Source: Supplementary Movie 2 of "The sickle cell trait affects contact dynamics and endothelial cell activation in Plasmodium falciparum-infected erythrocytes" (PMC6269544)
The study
The authors pass infected human red cells, either wild type (HbAA) or carrying sickle cell trait (HbAS), through a flow chamber over a confluent layer of human dermal microvascular endothelial cells, and combine tracking of single cells with computer simulations to study how the infected cells move and adhere.

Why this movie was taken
It is a representative recording for one condition, an infected HbAA red cell at the schizont stage (36 ± 6 h after invasion), FCR3 strain selected for binding to these endothelial cells. Fluorescence microscopy, single panel, grey on black. The signal is SYBR Green, a DNA stain that labels the parasite; the endothelial layer is not stained. Focus is set on top of the endothelial layer, so brightness changes as the parasite moves in and out of focus. Wall shear stress 0.03 Pa. Methods give 0.033 s between frames; no clock is printed. The white bar at lower right is the scale bar, 20 µm.

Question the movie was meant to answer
How does a schizont-infected HbAA red cell move over the endothelial layer under flow, and how do its speed and brightness behave over time?

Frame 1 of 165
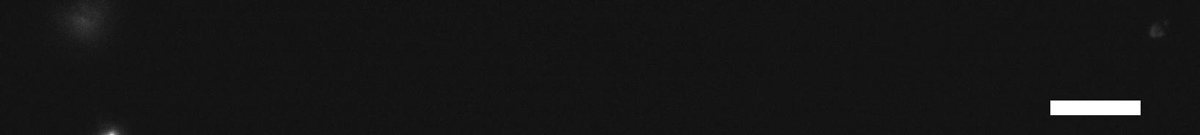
The system is a *Plasmodium falciparum* schizont inside a human HbAA red cell, driven by flow across living microvascular endothelium. By this stage the parasite has replicated its DNA several times and fills much of its host. In other work, such cells are stiffer and rounder than uninfected discs, and their surface knobs present PfEMP1, which binds endothelial receptors such as CD36 and ICAM-1. Those bonds keep mature parasites in the microvasculature and away from clearance in the spleen. At 0.03 Pa, shear pushes and turns the cell while bonds form at its leading side and break at its trailing side, so its motion reports the balance between drag, cell shape and adhesion. Because SYBR Green marks only parasite DNA, the off-centre parasite should act as a tracer: if the cell turns over, its brightness may rise and fall as the DNA approaches and leaves the focal plane.

At the start, three parasite signals lie far apart: a small, faint one a few micrometres wide at one end of the field, and at the other a broad haze, probably a parasite well out of focus, plus a compact bright one cut by the edge. The endothelium between them is unstained and shows no parasite. One frame cannot say which cells are adherent, rolling or drifting free.

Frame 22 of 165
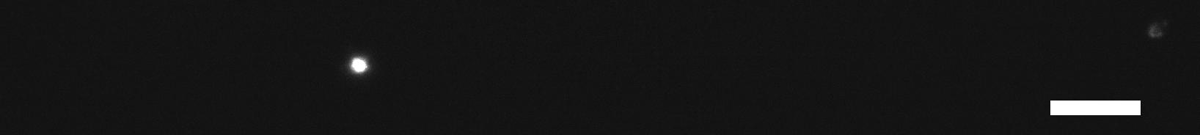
A schizont-infected red cell travels along the endothelium, already turning as it goes. At frame 3 its DNA signal is dim and blurred, with a dark gap a little over 1 µm wide at mid-cell. The gap moves to the trailing side by frames 5–6 and closes by about 11 while the DNA sharpens and brightens, as expected if an off-centre gap is carried round and the parasite comes into focus. It may be the haemozoin-filled food vacuole, which excludes the stain. A shallow dent on the leading flank at 18–20 fills by 22.

From frame 5 the cell covers 28 µm in 0.56 s, about 50 µm/s, without a stop. That is slower than I would expect for free flow a cell radius above a wall at this shear, so brief PfEMP1 bonds or wall drag may hold it back. Stable rolling of schizont-infected cells on CD36 is far slower, about 13 µm/min at three times this shear (PMC7066226).

The two upstream parasites also move, at about 115 and 57 µm/s, but a break in the recording after frame 2 means neither can be linked to this cell. The faint downstream parasite holds its place, so its host cell is probably firmly adherent.

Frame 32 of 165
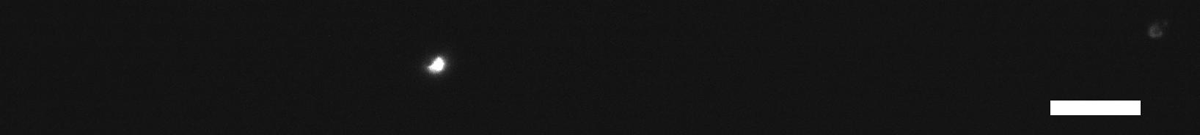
The infected cell appears to be rolling forward over the endothelium and completes a turn. Its unstained gap, hidden at frame 22, appears on the leading side by frame 24, crosses the middle at 27 and lies on the trailing side by frames 29–32. In a forward-rolling cell, only the wall-facing side moves backward relative to the centre, so the gap is probably passing underneath, near the focal plane. The total DNA signal drops by about a tenth as the gap crosses, then starts to recover, as expected for an off-centre gap carried round.

The gap was last at mid-cell near frame 3, so one turn takes about 0.8 s and 40 µm. That is well over the 22–25 µm circumference of a red cell, so the cell slips as it rolls; the visible front-to-back passage is only about a third of the turn. Unbound spheres near a wall turn with similar slip (PMC4968475), so rotation alone does not show PfEMP1 bonding, and some in-plane spin is possible. Speed is just over 50 µm/s. The downstream parasite stays put.

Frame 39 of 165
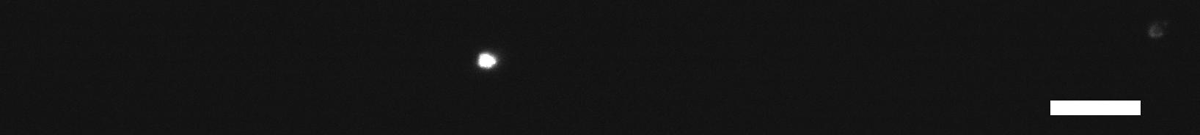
The infected cell seems to be carrying its parasite through the next part of the roll. The unstained notch on the trailing side narrows from frame 32 to 35 and is gone by frame 37, leaving a compact, full DNA signal. In a forward-rolling cell, the trailing face lifts off the endothelium, so the notch has probably risen to the far side while the DNA-rich part of the schizont turns down toward the wall and the focal plane. The total signal rises by about a tenth between frames 27 and 39, which fits, although saturation hides part of the change.

The cell advances about 11 µm in 0.23 s, or 48 µm/s, in even steps; the small drop in speed could come from the outline changing shape as the notch closes. No bond visibly holds it up, so any PfEMP1 contacts must be brief. The same closing was seen at frames 6–11, about 0.8–0.9 s earlier, in line with the turn time from the mid-cell crossings. If that holds, the notch should cross mid-cell again near frame 51. The downstream parasite remains in place.

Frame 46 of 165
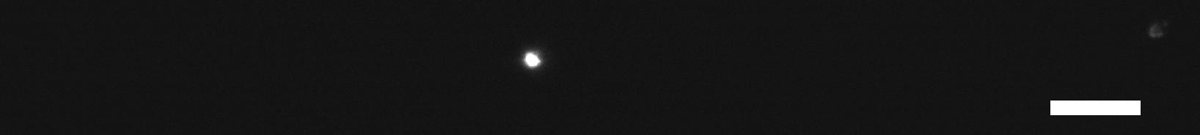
The infected cell keeps moving without arrest and shows a second landmark of its rotation. A notch opens by frame 40 on the cell's side flank, just ahead of centre, deepens by frame 43, then fills in from frame 44 without crossing to the trailing side. A similar but shallower dent appeared on this flank at frames 18–20, about 0.75 s earlier, so it probably recurs once per turn. It is not the gap that crosses mid-cell; a cleft between groups of daughter nuclei is a likely cause. Its place on one flank suggests that the turning axis is tilted rather than lying straight across the flow.

The total DNA signal peaks near frame 40, about half a turn after the gap crossed mid-cell, then falls as the notch closes and the bright area becomes more compact, probably because part of the schizont turns out of focus. The cell covers about 10 µm in 0.23 s, or 44 µm/s, in fairly even steps. This small slowing could reflect a changed cell orientation, more PfEMP1 contact, or the shifting DNA outline used to locate it. The downstream parasite has not moved, so its host cell still appears firmly adherent.

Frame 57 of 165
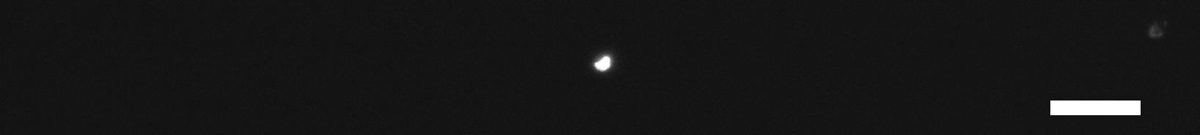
The infected cell again carries its parasite from front to back as it travels, which strengthens the case for rolling. The unstained notch opens on the leading side at frame 48, reaches mid-cell at 50–51, as the 0.8 s turn predicted, and lies on the trailing side by 53–55, then shallows by 57. The DNA signal splits and weakens mid-passage, then recovers as a broader bright mass, probably as more of the schizont's nuclei turn into focus. However, the notch stays along one flank, so the axis is probably tilted, or some in-plane spin is mixed in.

Crossings near frames 3, 27 and 51 are each about 0.8 s apart, and travel per turn is 40 and then 38 µm, so the cell still slips as it rolls. Both figures assume that the same gap returns each time, which the matching shape supports.

The cell covers about 16 µm in 0.36 s, or 44 µm/s, without a stop, so no lasting PfEMP1 bond is evident. The downstream parasite stays put.

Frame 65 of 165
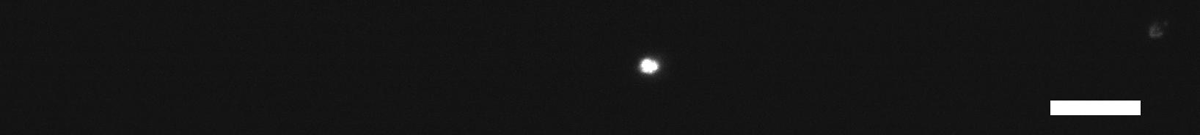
The infected cell is probably completing another turn as it rolls, now a little more slowly. The trailing notch fills in from frame 57 to 60 and is gone by 61, leaving the schizont's DNA as a full, rounded mass. It then lengthens along the flow and becomes lobed, with a shallow dent on the leading flank by 65, perhaps a gap between clusters of daughter nuclei.

This sequence echoes the notch closing at frame 37 and a flank notch opening at 40, about 0.8 s earlier, the same spacing as the mid-cell crossings. Several different landmarks of the parasite therefore agree on one turn time, now over about 34–35 µm, which implies rolling with slip. The dent deepening over the next few frames would support it.

The cell covers about 10 µm in 0.26 s, or 39 µm/s, in even steps. The gradual fall from 50 µm/s could reflect more brief PfEMP1 contacts or travel closer to the endothelium; no bond visibly arrests it. The downstream parasite stays put.

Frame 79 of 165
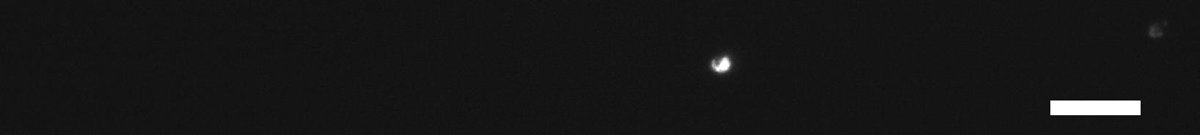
The infected cell has repeated its front-to-back sequence, which is the best evidence so far for periodic rolling. The flank dent deepens by frame 67, then the leading lobe fades, leaving a leading notch by 72. This gap reaches mid-cell near 77 and moves toward the trailing side by 79, still along the same flank, so the tilted axis persists. The DNA signal weakens and becomes mottled at 74–77, probably as the DNA-poor face passes the focal plane and clusters of daughter nuclei are resolved, then brightens on the leading side. Dips in total signal near 27, 50 and 78 match the crossings.

Mid-cell crossings near frames 3, 27, 51 and 77 give turns of about 0.8–0.86 s. Travel per turn falls from about 38 to 32 µm, nearer a red cell's circumference, so slip is reduced but not gone.

The cell covers 16 µm in 0.46 s, about 35 µm/s, without stopping. More brief PfEMP1 contacts could explain both the slowing and the reduced slip, as could a smaller gap to the endothelium. The downstream parasite stays put.

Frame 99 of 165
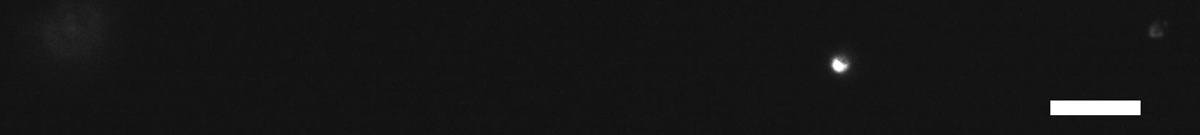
The infected cell keeps rolling through another turn, and its slowing has not continued. It covers about 26 µm in 0.66 s, or 40 µm/s, in fairly even steps. The recovery from 35 µm/s argues against a steady build-up of PfEMP1 bonds; contacts or the gap to the endothelium probably vary along the path.

The trailing notch closes by frame 86, leaving a full DNA signal that lengthens by 89. A flank dent appears by 92, and by 99 the leading flank is dark, as at frame 72. Full-signal phases near 37, 61 and 86 support a turn of about 0.8 s. The latest turn spans roughly 31 µm, still beyond a red cell's circumference, so some slip remains.

A second parasite enters upstream as a broad, faint haze at 95–96 and travels at roughly 160–200 µm/s, about four to five times faster than the rolling cell. Its host is probably unbound and carried by faster flow off the endothelium, a useful contrast. The downstream parasite stays put.

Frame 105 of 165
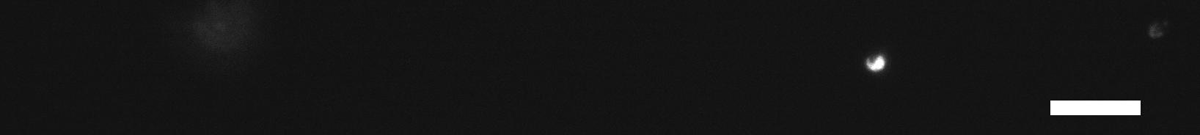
The infected cell completes another front-to-back passage on schedule, so periodic rolling is now well supported. The unstained gap lies on the leading flank at frame 99, reaches mid-cell at 102 and sits toward the trailing side by 104–105. The DNA signal becomes more mottled and dimmer during the crossing, then brightens on the leading side, as expected when DNA-rich parts of the schizont turn back toward focus.

Mid-cell crossings near frames 27, 51, 77 and 102 give turns of 0.8–0.86 s. The last carries the cell about 33–34 µm, so slip persists. The gap staying on the same flank keeps the axis tilted. Speed is steady at about 41–42 µm/s with no arrest, consistent with brief PfEMP1 contacts, though wall drag alone is not excluded.

The faint upstream parasite passes at about 165 µm/s. If the medium is water-like, undisturbed flow reaches that speed only about 4–6 µm above the endothelium, so its host may ride just clear of the cell layer; it is still probably unbound. The downstream parasite stays put.

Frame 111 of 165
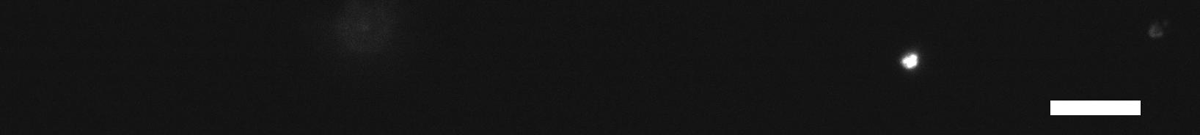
The infected cell is carrying its DNA-poor gap up over the trailing side, completing the closing half of another roll. The gap does not simply fill. The thin rim of DNA behind it shrinks to a spur by frame 107 and is nearly gone by 109, leaving a straight trailing flank that bulges into a compact, lobed mass by 110–111. This fits trailing nuclei being lifted off the endothelium and out of focus while the DNA-rich part of the schizont turns down toward it, though the signal is too saturated to rank brightness.

The full-signal phase returns on time (frames 37, 61, 86 and now about 111), so the turn stays near 0.8 s. The cell covers about 7.5 µm in 0.2 s, or 38 µm/s, in even steps. Stable speed and period suggest a steady balance of shear, wall drag and probably brief PfEMP1 bonds, with slip persisting.

The out-of-focus parasite still travels about four times faster, near 160 µm/s, so its host remains probably unbound. The downstream parasite stays put.

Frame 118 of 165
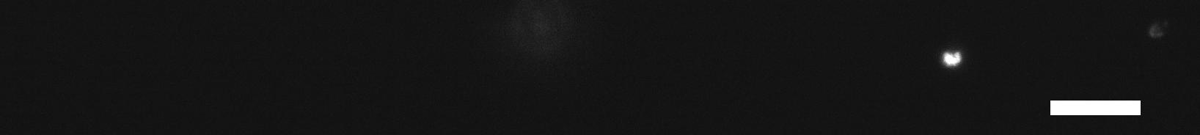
The infected cell is starting its next roll on schedule, turning a DNA-poor face down onto its leading side. The remaining trailing cleft closes between frames 111 and 115 as the schizont's DNA signal fills out and lengthens along the flow. A dent then opens on the same flank, just ahead of centre, at 116 and deepens by 118, leaving a thinner leading lobe of DNA, probably a group of daughter nuclei beside it.

Flank dents near frames 18, 41, 66, 92 and now 117 repeat every 0.76–0.86 s, matching the mid-cell crossings, so the cell keeps the same tilted axis over several turns. In earlier turns the dent filled before the main gap opened on the leading side some six frames later. If that order holds, the main gap should reach mid-cell near frame 127.

The cell covers about 9 µm in 0.23 s, or 40 µm/s, in even steps, so no lasting PfEMP1 bond is evident; wall drag alone remains possible. The out-of-focus parasite, at about 170–175 µm/s, and the stationary downstream one behave as before.

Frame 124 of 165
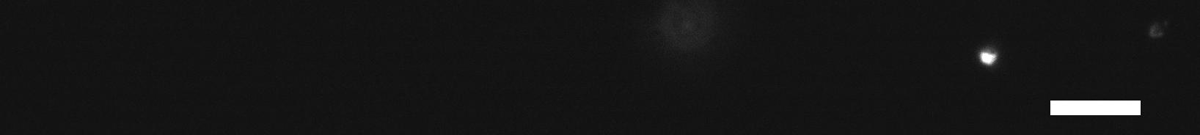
The infected cell repeats the next stage of its roll: the leading part of its parasite fades, probably as those daughter nuclei turn out of focus. The flank dent deepens and lies near mid-flank by 119–120, then flattens by 122–123 as a faint DNA haze spreads over that flank. By 124 the DNA on the leading flank has receded, leaving a sloping edge like the dark leading flank at frame 99, 0.83 s earlier. That supports the same turn period and tilted axis. The dent closes before this edge recedes, as in earlier turns, so the receding edge is probably where the main gap will open; the test near frame 127 still stands.

The total DNA signal falls by about a tenth from 118 to 124, the usual dimming before the gap crosses. The cell covers about 8 µm in 0.2 s, or 40 µm/s. Its steps shorten slightly after 121, which could be brief PfEMP1 contact or simply loss of the leading DNA shifting the apparent centre. The out-of-focus parasite, at about 165 µm/s, and the stationary downstream one behave as before.

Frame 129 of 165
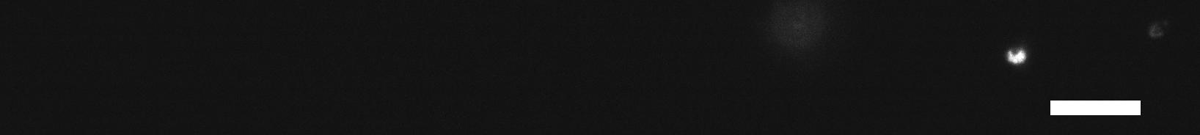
The infected cell passes the test set at frame 118: its DNA-poor gap reaches mid-cell at about frame 128, one frame later than predicted, so periodic rolling holds for a fifth turn. The gap forms from the receded leading flank. From 125 to 127 a new leading lobe of DNA brightens in front of it, probably daughter nuclei turning down toward focus, and encloses a notch that lies just behind centre by 129. The notch is compact, a little over 1 µm wide, which fits the haemozoin-filled food vacuole, though a cleft between nuclei is possible.

Crossings near 3, 27, 51, 77, 102 and 128 give turns of 0.8–0.86 s. The last covers about 34 µm, so slip and the tilted axis persist. Total DNA signal is lowest near 126, close to the crossing as in earlier turns. The cell moves evenly at about 39 µm/s, with no lasting PfEMP1 bond evident.

The out-of-focus parasite slows slightly to about 155 µm/s while staying just as blurred, so its height above the endothelium is not clearly changed. The downstream parasite stays put.

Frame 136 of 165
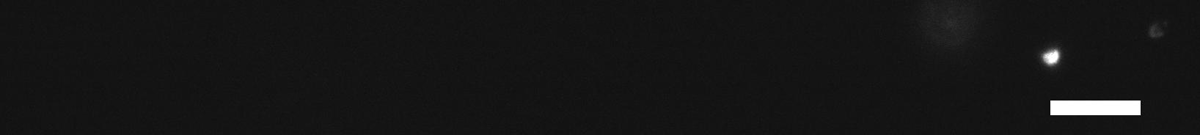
The infected cell is lifting its DNA-poor gap off the endothelium and over its trailing side, while nuclei on the leading side probably turn into focus. The notch slides behind centre by 131, narrows to a trailing step at 133–134 and is nearly gone by 136, leaving a full signal with one sloping flank. This phase is due about now, 0.83 s after frame 111, so the roll keeps its rhythm and tilted axis.

The cell has slowed to about 34 µm/s (7.8 µm in 0.23 s). Both edges of the DNA signal slow, so this is not just a changing outline. The last full turn covers about 32 µm; unchanged timing with less travel would mean less slip, perhaps through more brief PfEMP1 contacts or a smaller gap to the wall. No arrest occurs.

The out-of-focus parasite moves at about 145 µm/s and grows fainter. It is now catching up with the rolling cell, on a track about 7 µm to its side. The downstream parasite stays put.

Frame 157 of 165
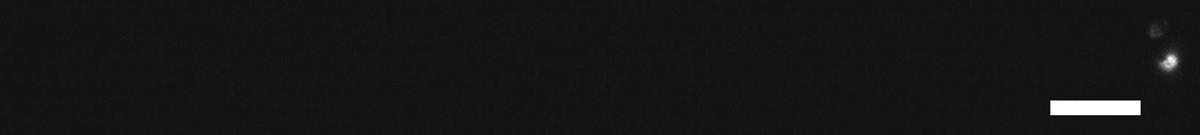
The infected cell is overtaken by the unbound one, and its smooth roll is briefly disturbed. The out-of-focus parasite passes about 8 µm to its side near frame 142. From about 140 to 149 the rolling cell shifts roughly 2 µm away from that side, its DNA dims and blurs into a wide halo, and its speed rises from about 32 to 41 µm/s. The halo outlasts the passing light and sharpens only slowly from 150, and earlier turns showed nothing like it, so this is more than rotation: the cell probably lifted off the focal plane. The passing cell may have pushed it through the fluid, but a bump in the endothelium or loss of PfEMP1 contacts could do the same.

Rotation continues. A notch lies at mid-cell on the usual flank at 153, on schedule, and reaches the trailing side by 157. This sixth turn takes about 0.83 s over 30 µm.

The passing glow also outlines an unstained body a few micrometres across around the stationary downstream parasite at 144–147, probably its host cell. The rolling cell passes that parasite without pausing, and it stays put.

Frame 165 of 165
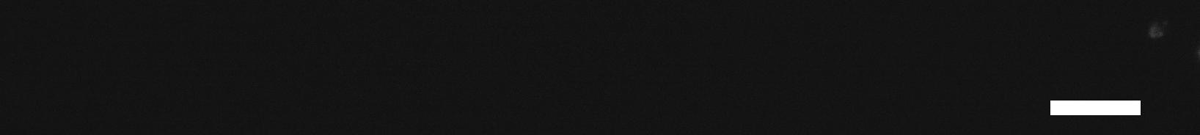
The rolling cell finishes one more closing phase on time and is then carried out of view, still unarrested. The trailing spur of parasite DNA fades from frame 157 to 160, leaving a full, rounded, mottled signal by 161, probably as the DNA-rich side of the schizont turns toward the endothelium. The signal sharpens and the cell drifts back sideways, as if settling after its disturbance. Full phases near 37, 61, 86, 111, 136 and 161 give five turns of about 0.82 s. The cell moves at about 34 µm/s, slower again as focus returns, which could reflect more PfEMP1 contact or a smaller gap to the wall. It starts to cross the edge of the field at 162 and is almost gone by 165.

Overall, it covers about 220 µm in 5.2 s, about 42 µm/s. Brightness and shape cycle with rotation, but speed does not: it drifts slowly and shows no clear rhythm at the turn time, so the cell rolls smoothly, with some slip and on a tilted axis. Brief bonds are possible but not shown directly. The downstream parasite never moves, so its host cell is probably firmly adherent under the same flow.

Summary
A *P. falciparum* schizont packs its replicated DNA into a stiffened, rounded red cell. In other work, PfEMP1 on surface knobs binds endothelial receptors, so flow pushes and turns such a cell while bonds form ahead and break behind. Here the SYBR Green-stained parasite, with its DNA-poor gap, acts as a built-in rotation marker. After a break in the recording at frame 2, one infected cell is followed from frame 3 (about 0.07 s) until it reaches the edge of the field near 5.3 s (frame 162), covering about 220 µm without stopping. Its gap repeatedly passes from leading to trailing side, crossing mid-cell near 0.1, 0.9, 1.7, 2.5, 3.3, 4.2 and 5.0 s, so six turns take about 0.82 s each. Speed falls from 50 to 35 µm/s by 2.6 s, recovers to 40, then varies between about 32 and 41. A second parasite, out of focus and probably unbound, enters at 3.1 s, travels about four times faster and overtakes the rolling cell near 4.7 s. The rolling cell then shifts aside, blurs and speeds up for about 0.3 s. A downstream parasite stays in place throughout, probably inside a firmly adherent cell.

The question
The infected cell moves continuously and probably rolls smoothly, averaging about 42 µm/s with modest, slow speed changes and no arrest. Its DNA signal changes shape and brightness with each turn: total brightness is lowest near each gap crossing (frames 27, 51, 77, 102, 128) and highest about half a turn later, by some 15% from trough to peak even with saturation hiding part of the swing. Speed shows no clear rhythm at the turn time, so brightness and speed are not locked together. A slower loss of brightness of about a fifth over the run, also seen in the stationary parasite, is probably bleaching. The clearest dimming, near 147, is not an ordinary turn. The movie answers the question well for motion and turning, but adhesion is inferred, not shown: the membrane is unstained and unbound cells also turn near a wall.

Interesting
First, travel per turn falls from about 40 to 30 µm while the period barely changes; a red cell 7–8 µm wide has a circumference of about 22–25 µm. Unbound spheres near a wall turn with similar slip (PMC4968475), and stable rolling on CD36 is hundreds of times slower, about 13 µm/min at three times this shear (PMC7066226). So this cell is either barely touching the endothelium or making very brief bonds. Confidence is moderate, as its own size was not measured. Membrane labelling, receptor-blocking antibodies and a bare-surface control would test it.

Second, the DNA-poor gap stays on one flank for six turns, suggesting a stable, tilted rolling axis set by parasite position or uneven cell shape or knobs. Confidence is moderate for the axis, low for its cause; the gap may be the food vacuole or a cleft between nuclei. Fast 3D imaging with haemozoin contrast would test it.

Third, the sideways shift, blur and speed-up coincide with another cell passing about 8 µm away. Flow from the passing cell may have lifted the roller, but a bump in the endothelium or lost bonds could do the same. Confidence in the coincidence is high, in the cause low; recording many such passes, with the endothelium visible, would test it.

